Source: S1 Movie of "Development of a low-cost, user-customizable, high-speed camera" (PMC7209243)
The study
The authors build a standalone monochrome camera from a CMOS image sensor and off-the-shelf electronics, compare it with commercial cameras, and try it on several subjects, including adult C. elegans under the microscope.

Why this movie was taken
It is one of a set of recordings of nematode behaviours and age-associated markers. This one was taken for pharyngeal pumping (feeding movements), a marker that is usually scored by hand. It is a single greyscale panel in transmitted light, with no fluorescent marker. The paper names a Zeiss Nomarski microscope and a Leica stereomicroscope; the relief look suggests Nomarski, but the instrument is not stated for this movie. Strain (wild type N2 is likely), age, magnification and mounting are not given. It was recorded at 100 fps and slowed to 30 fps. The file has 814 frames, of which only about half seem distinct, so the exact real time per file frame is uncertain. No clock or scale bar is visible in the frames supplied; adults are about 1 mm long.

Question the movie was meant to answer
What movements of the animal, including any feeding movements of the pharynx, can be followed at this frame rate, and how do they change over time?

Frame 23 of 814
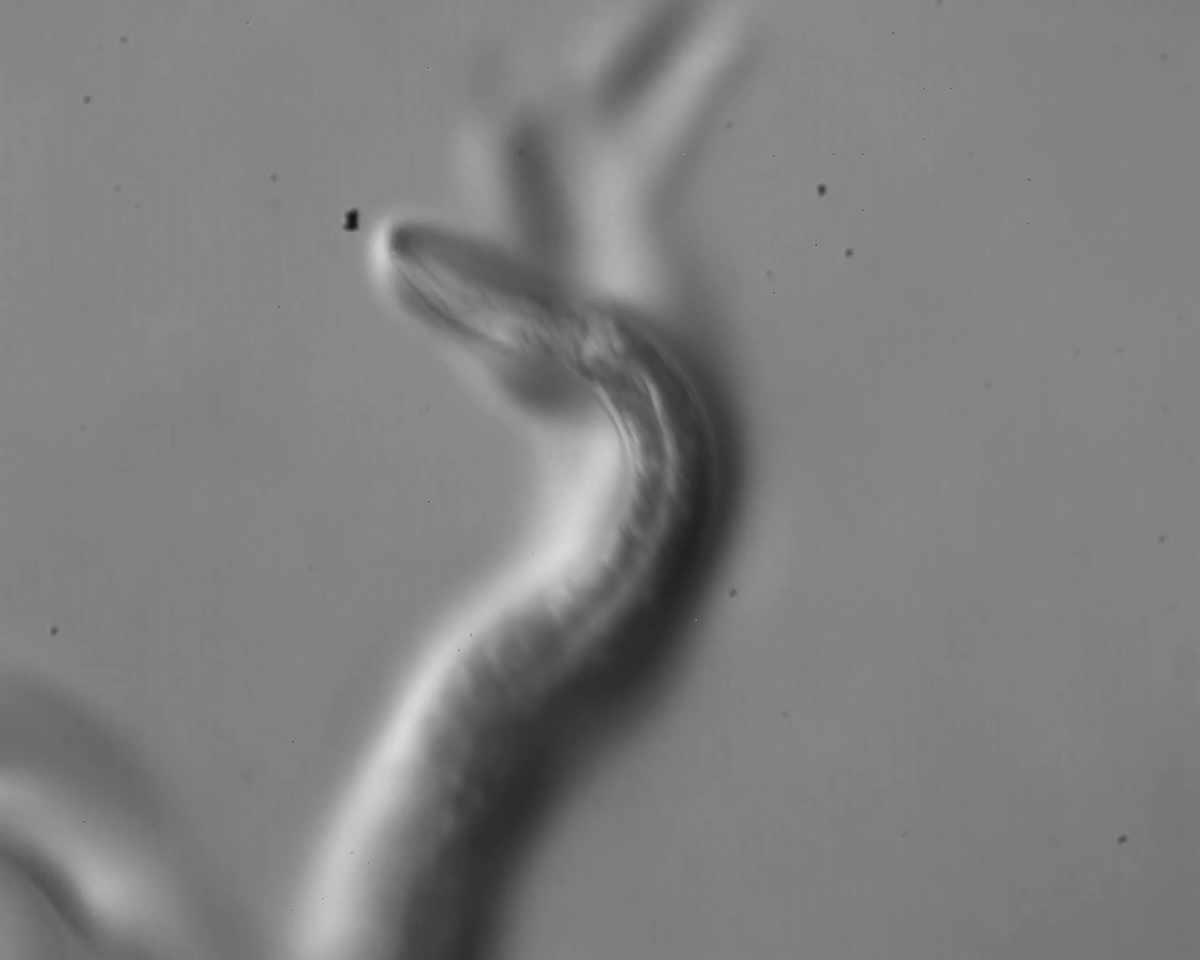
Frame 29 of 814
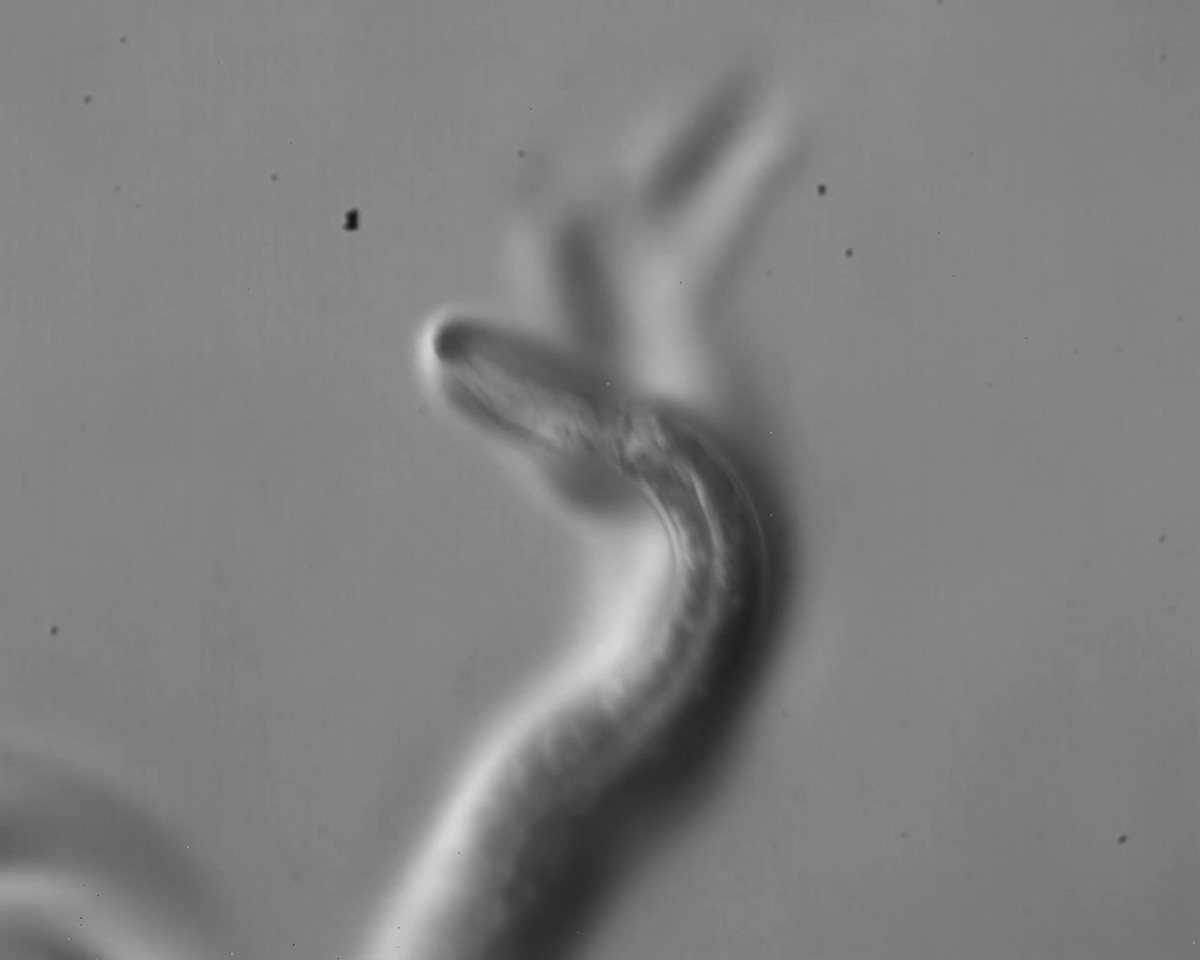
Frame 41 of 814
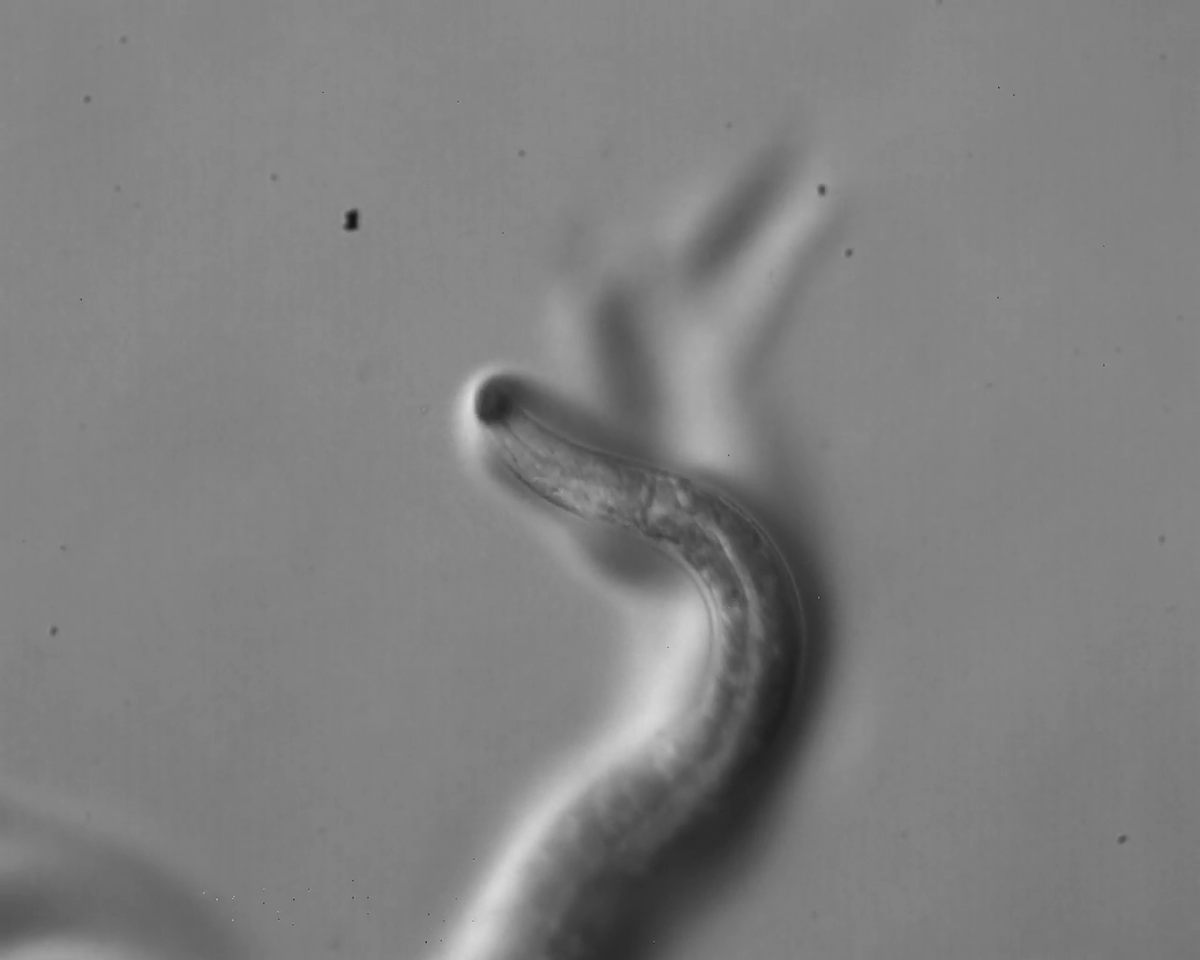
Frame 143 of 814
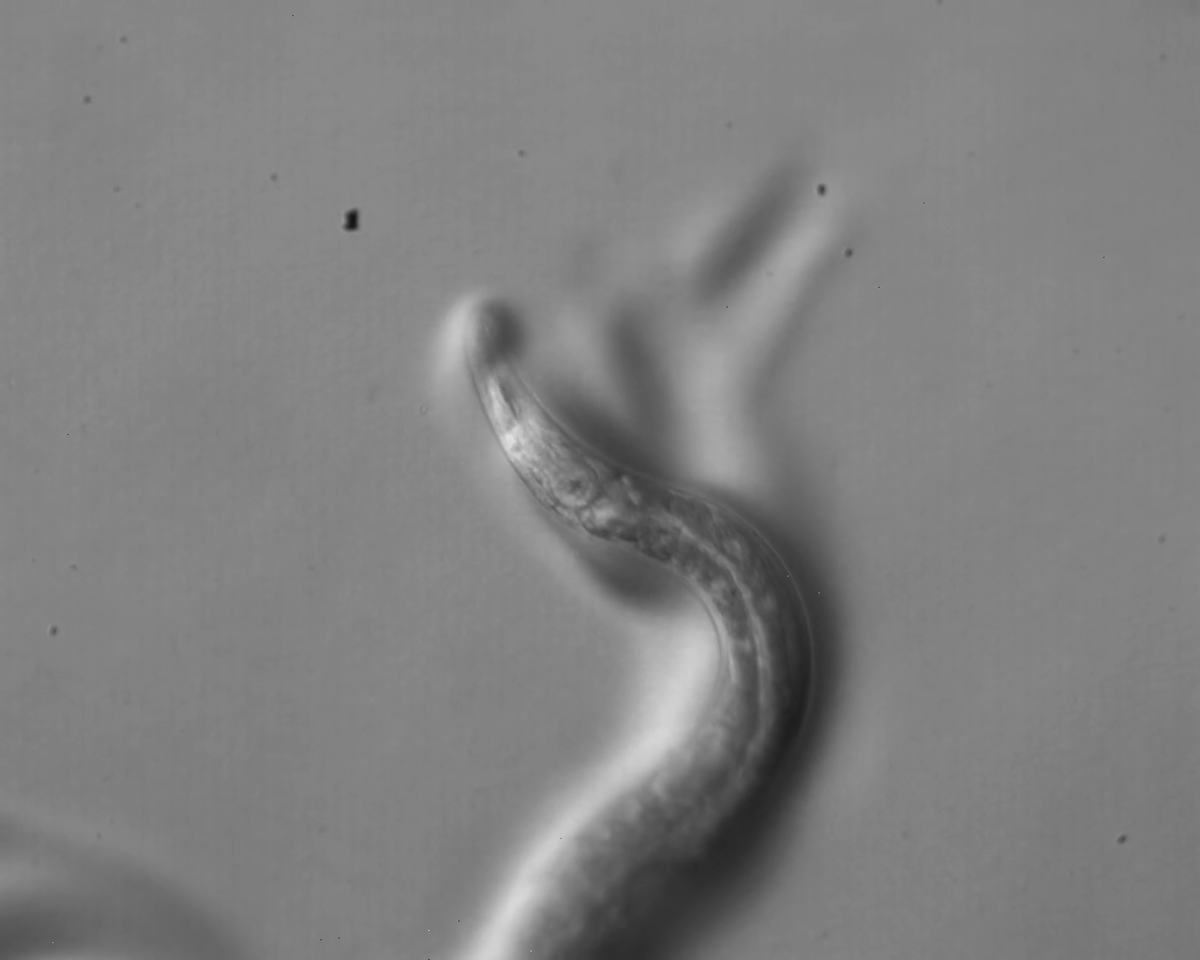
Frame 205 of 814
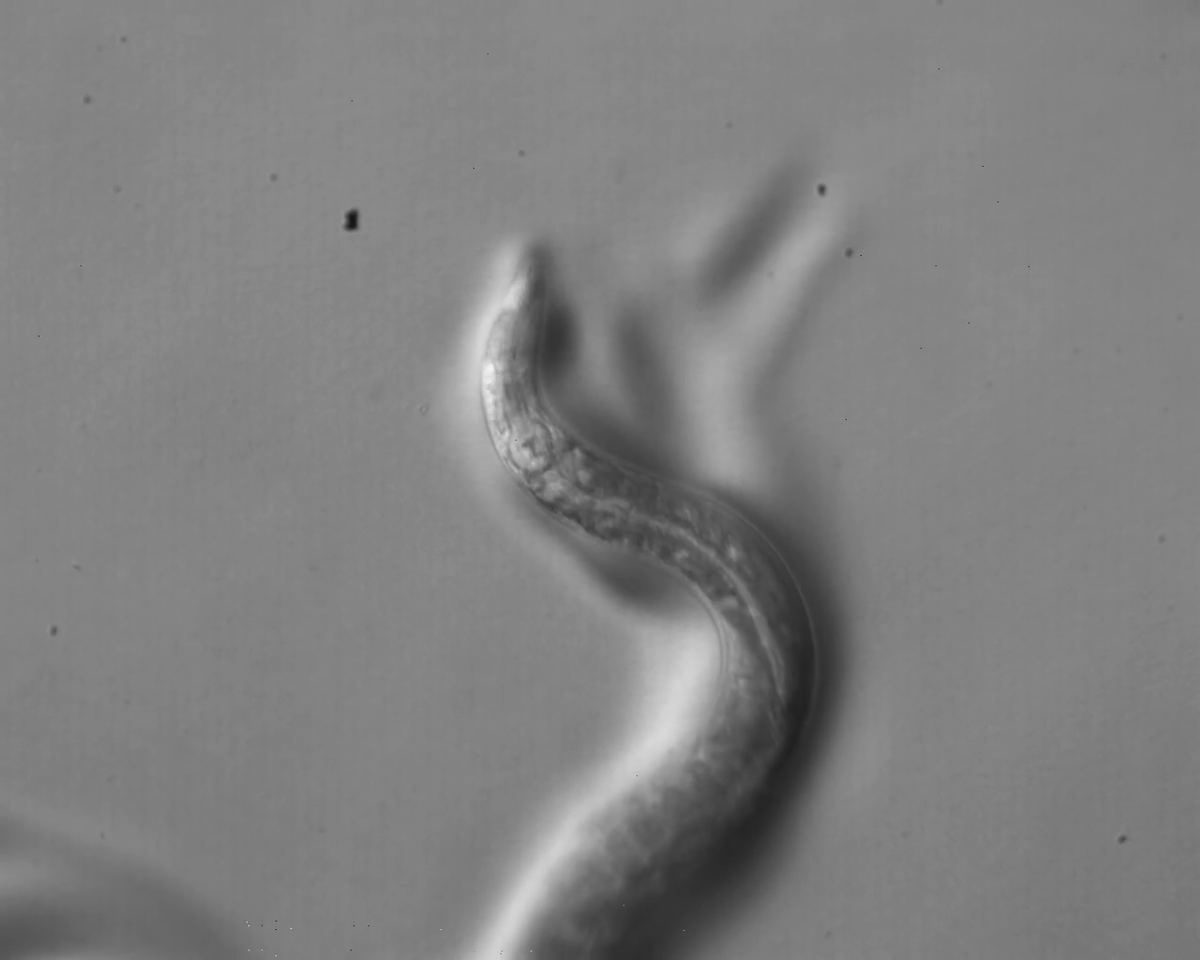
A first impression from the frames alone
The fan of furrows may be a record of repeated probe, retreat and re-aim cycles from one pivot. Seen: before the recorded reversal, at least two blurred bands already diverge from near the neck bend, each about as long as the head region (frames 23-143). During the reversal the withdrawing head exposes a new band of the same look (534-577), and the nose hook leaves a small mark (604-650). By 771-813 the new heading lies between the newest band and the older oblique one, roughly parallel to the older one. Inference: the older bands could be this animal's own earlier probes, so the filmed reversal would be one of a series of re-aimed advances from the same place. The notes treat the furrows mainly as ground references. Tracks made by another worm, or by an unrelated earlier passage, are also possible.

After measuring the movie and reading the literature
Dead-end grooves may record a worm's earlier probes
One filmed worm backed out of a fresh groove in the agar and set off at a new angle, and a dead-end groove already beside it has the same measured width, so it may have made such a probe before filming, although the old groove held its depth while the fresh one faded.

Two things must be said first. Nobody filmed the old furrows being made, so their authorship cannot be tested here; and one measurement goes against a simple match between old and new. Everything below rests on one worm, with one filmed retreat and one measurable old branch of two.

A worm crawling on agar lies in a groove. The stage was moved several times, so I registered the frames on an old furrow; sensor dust stays put while worm and furrows move together, which rules out an optical ghost.

The reported fan is real. Before the filmed retreat a Y of two branches already leaves the track at the neck bend. The worm advances in a third direction. From about frame 513 to 577 it backs out by about 0.18 mm, and the head uncovers a new blind groove that ends where the nose had been. The nose hooks left and leaves a small mark, then the animal advances at about 52 degrees, some 14 degrees from the old oblique branch.

The first reader's own refutation was width. Dark-to-bright spacing is mostly 22-25 half-resolution pixels in the filmed groove and 23-25 in the oblique branch, against about 43 and 31-35 for body tracks here and in S4. The oblique branch fades to near background past its tip and does not resume. The vertical branch shares a wall, so its width is untested, and a faint smear lies beyond its tip.

Against this, the fresh groove lost 40-45% of its contrast in about 2.4 seconds, while the old branch held near the fresh starting level for over five seconds before. The old branch was therefore not a twin made moments earlier. It was deeper, held longer and already settled, or made by another animal. I put authorship by this worm at about 0.7.

Three parts of the interpretation go too far. The pivot is a bend in the track, not a hinge in the animal: the pharyngeal bulb slides back about 0.14 mm. The number of earlier cycles is open, because the short branch may be a sideways swing. Aiming is not shown; a similar heading may follow from the same head bend at the same phase of the body wave. None of the three other movies opened has a free probing head.

The source paper shows the fan in Fig 7A without comment. Short reversals that end directly in forward movement are already described as 'pure reversals' (PMC8570696). What is left is a modest idea: a blind, head-width groove may betray an unfilmed reversal. Filming one worm on fresh agar for some minutes, and following how its grooves fade, would settle it.

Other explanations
(1) Another worm, or an unrelated earlier visit by this worm: about 0.25. For: the old branch is stable while the fresh groove fades; the paper's plates are covered by tracks (Fig 6). Against: agar around it is smooth, the measured branch is blind and head-width, and it is rooted at this worm's own neck bend.
(2) Within the favoured account, one earlier advance plus a sideways head swing rather than two probes: about 0.5, conditional on the favoured account. For: the vertical branch is short and shares the right wall; the filmed nose hook also leaves a mark without an advance. Against: it looks longer and deeper than that mark.
(3) Agar scratch or preparation mark: about 0.04. For: stable contrast. Against: same three-band profile and width as the filmed groove.
(4) Optical ghost, dust or splice: about 0.01. Furrows move with the stage while dust stays fixed.
(5) For the heading only: the final heading is near the old branch because the head bends the same way at the same phase of the body wave, about 0.7; nothing here separates this from choice.

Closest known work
Nearest: PMC8570696 (opened, passages). It divides local-search reversals into short (<0.5 body length) and long, and describes 'pure reversals' that end directly in forward movement. Same: the one filmed retreat (about 0.18 mm in an animal of about 1 mm, with no omega turn) fits that class. Left as new: only the idea of reading earlier, unfilmed reversals from blind grooves, which is inferred here and not shown.
PMC4358340 (opened, passages): local search with many sharp turns in one area; no grooves in the passages read.
PMC13518797 (opened, passages): crawling mechanics, mentions groove curvature; no reversals read from grooves in the passages read.
Not opened, search openings only: PMC5030097, PMC12310198, PMC4653917, PMC12973072 (turns, foraging states, reversal-turn sequences, video-based trails).

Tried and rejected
My first draft said groove contrast hardly falls during the film. A direct test away from the head contradicted this: the fresh groove loses 40-45% in about 2.4 s. That statement is withdrawn and the probability lowered. Dating the old branch by its fading: not possible, since it is already stable and its starting depth is unknown. First single-template registration lost the furrow at the top of the field and was replaced by a chained, cropped one. Frames 1-15 dropped. Width of the vertical branch alone: not measurable. Repeat in S3-S5: no suitable case.

